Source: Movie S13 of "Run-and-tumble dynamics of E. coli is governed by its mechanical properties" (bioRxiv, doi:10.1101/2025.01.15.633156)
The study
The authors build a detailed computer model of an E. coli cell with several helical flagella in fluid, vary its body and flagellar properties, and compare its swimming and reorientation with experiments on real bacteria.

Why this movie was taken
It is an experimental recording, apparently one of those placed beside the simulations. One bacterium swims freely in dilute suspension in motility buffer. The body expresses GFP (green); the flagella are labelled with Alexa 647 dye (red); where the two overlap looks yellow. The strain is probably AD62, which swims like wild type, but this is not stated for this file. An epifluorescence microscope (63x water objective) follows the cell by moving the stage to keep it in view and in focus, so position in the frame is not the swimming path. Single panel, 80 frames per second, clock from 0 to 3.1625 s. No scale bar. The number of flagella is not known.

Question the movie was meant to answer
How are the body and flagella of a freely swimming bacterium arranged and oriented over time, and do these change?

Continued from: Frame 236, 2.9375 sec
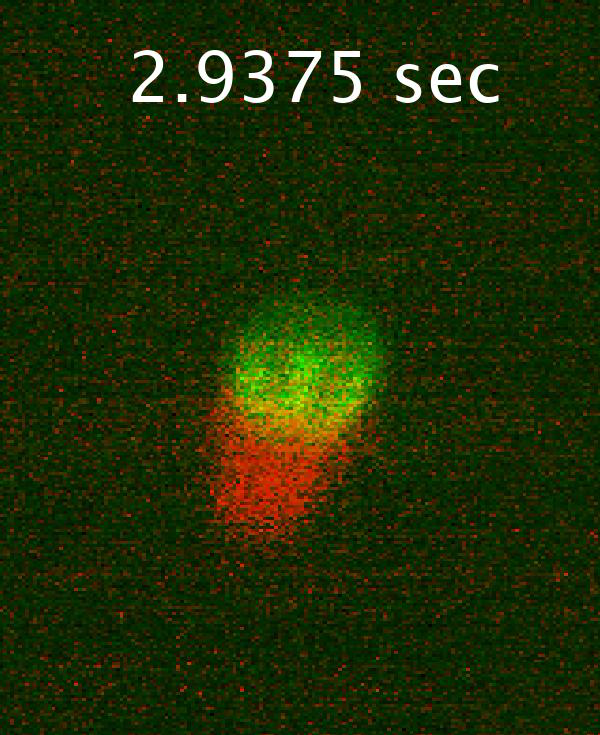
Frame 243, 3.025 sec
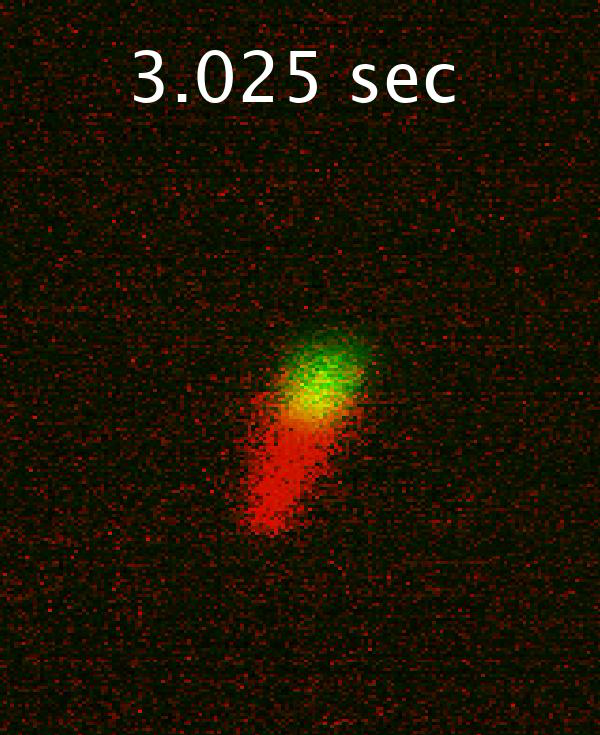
The cell is still running: its flagella stay gathered behind the same pole, so the early tumble I considered at 2.9375 s now looks unlikely. Once back in focus, the bundle is slender with a single tip and no stray filament, and it lies nearly in line with the body. Its projected heading changes by less than 10 degrees, so the earlier swing was probably a modest drift or wobble within the run. The bundle has now lasted nearly 1 s, about the mean run length reported for wild-type *E. coli*, suggesting that most motors remain counterclockwise.

The GFP-filled body blurs most around 2.975 s and sharpens by 3.0125 s without turning, repeating the episode near 2.6 s. A tilted run with focus catching up intermittently would explain both. The front remains fainter and less sharp than the bundle's tip, which fits that tilt. Alexa 647 signal also extends along one flank of the body, probably from filaments rooted there and swept rearward.

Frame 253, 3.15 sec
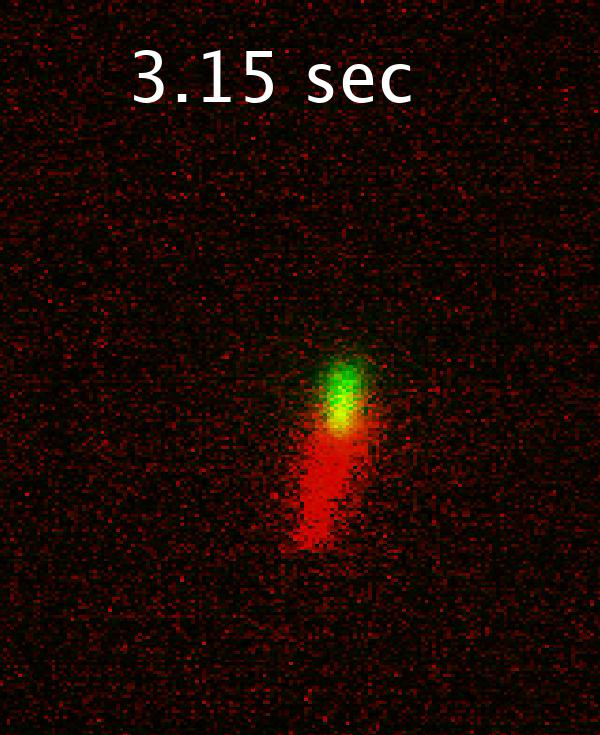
The cell is still running, and with its body back in focus the wobble is visible again. One bundle trails from the same pole with no strand leaving it. It has now lasted about 1.1 s, so most motors are probably still counterclockwise.

The GFP-filled body rocks back and forth by roughly 10 degrees, leaning furthest one way at 3.05, 3.0875 and 3.125 s. That spacing of 37.5 ms repeats the beat of the 1.2–1.6 s run, so the rocking probably keeps pace with body counter-rotation at about 27 turns per second, although so few cycles here would not establish it alone. The broad shoulder of Alexa 647 signal at the bundle's base also moves from one flank at 3.0625 s to the other by 3.0875 s, and returns by 3.1375 s, as expected if the turning body carries off-axis filament bases around.

The bundle's heading drifts by only about 10–15 degrees in projection. The body ends roughly 10 degrees off it, so this looks like wobble plus slow drift rather than a tumble.

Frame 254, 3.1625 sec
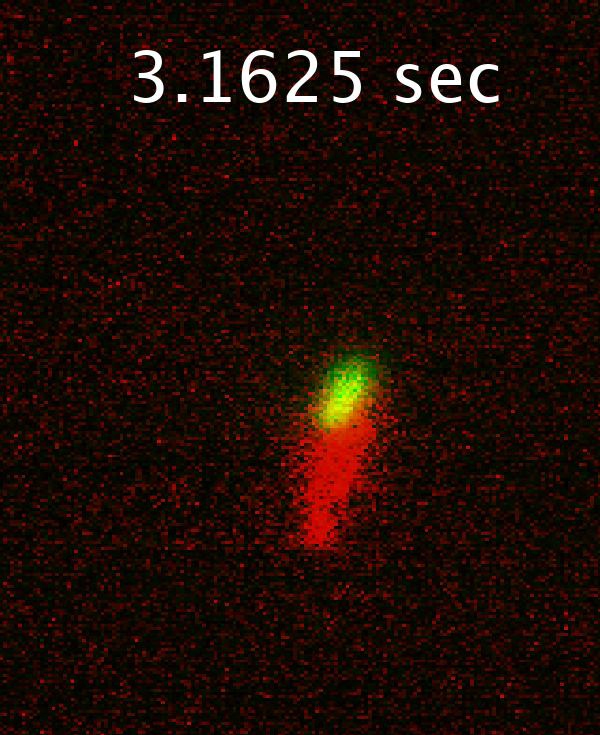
The cell ends the recording still in its run, with the body rocking against a bundle that holds its course. In 12.5 ms the GFP-filled body swings by roughly 20–25 degrees in projection, crossing from one side of the bundle axis to about 10 degrees on the other. The Alexa 647-labelled bundle keeps its heading to within a few degrees and sheds no strand. This lean comes 37.5 ms after the last one the same way, at 3.125 s, so it is the next beat of the same rocking. At that pace the body makes about a third of a turn between frames, so most of a swing can fall within one step. The swing is larger than the 10-degree rocking I gave at 3.15 s, perhaps with hooks letting the body tip further, and one frame cannot exclude an early tumble.

The bundle has lasted about 1.1 s since 2.0625 s, and the movie stops before it ends. Across the recording, the body–bundle angle is not fixed: it oscillates during runs and is reorganised when filaments leave or rejoin, probably through motor switching.

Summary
*E. coli* swims by turning helical flagella with rotary motors. From other work, counterclockwise rotation gathers them into a pushing bundle while the body counter-rotates; motors switching to clockwise can release filaments and reorient the cell.

Here the flagella began as a broad tail, split by 0.0625 s and regathered by 0.25 s on a new heading. After only about 0.25 s bundled, the cell tumbled again: filaments splayed in at least three directions at 0.575 s, so it has at least three flagella. By 0.6625 s the heading had changed by roughly 110 degrees in projection, the body apparently having turned the long way round. Partial rebundling and loosening continued until about 1.225 s, long beside mean tumbles of about 0.2 s in buffer (PMC4938119). A run followed until about 1.6 s, with the body wobbling against a steady bundle. One filament then left, lay ahead of the body at 1.95 s, and was recaptured by 2.0625 s as the body swung about 50 degrees. The last bundle survived until the recording ended, about 1.1 s, through changes in focus. Motor rotation was never visible, so switching is inferred.

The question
The movie answers it partly. The arrangement clearly changes. During runs, the flagella trail from one pole, usually within about 10–20 degrees of the body axis, while the body rocks about them roughly every 37 ms (1.325–1.5875 and 3.05–3.1625 s most clearly). During tumbles, they form a fork (1.025 s), splay in several directions (0.575 s) or extend from both poles (1.95 s). Large turns accompany some reorganisations, but loose bundles at 0.9–1.025 s left body orientation nearly unchanged. Angles are projections, and defocus hides the body's true tilt (2.65 s). One cell, unresolved filaments and 80 frames per second leave flagellar number and rotation sense undetermined. The rocking appears at about 27 per second, but sampling cannot exclude a rate near 53.

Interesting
1. One filament stayed ahead of the body until 2 s with little net turning; the main swing came with recapture. Rebundling may drive part of reorientation. The sequence is clear, causation uncertain and seen once. High-speed three-dimensional tracking of many tumbles could compare turning before and during recapture.

2. The body rocks about every 37 ms while the bundle nearly holds course, with the same beat in separate runs. The base of the bundle shifts from flank to flank at a similar pace. Flexible hooks probably permit this, with body roll setting the period. I am fairly confident of the beat, clearest at 1.2–1.6 s, and less of its cause. Test with faster imaging, a surface mark to follow roll, and hook-stiffness mutants.

3. Early bundles repeatedly loosened, but the last persisted over 1 s, close to the mean run of 0.95 s reported in buffer (PMC4938119). Chance switching, changing CheY-P (the signal promoting clockwise rotation) or excitation light could explain this. Confidence in any cause is low. Test with many cells, varied illumination and *cheY* mutants; loosening without CheY would point to mechanics.

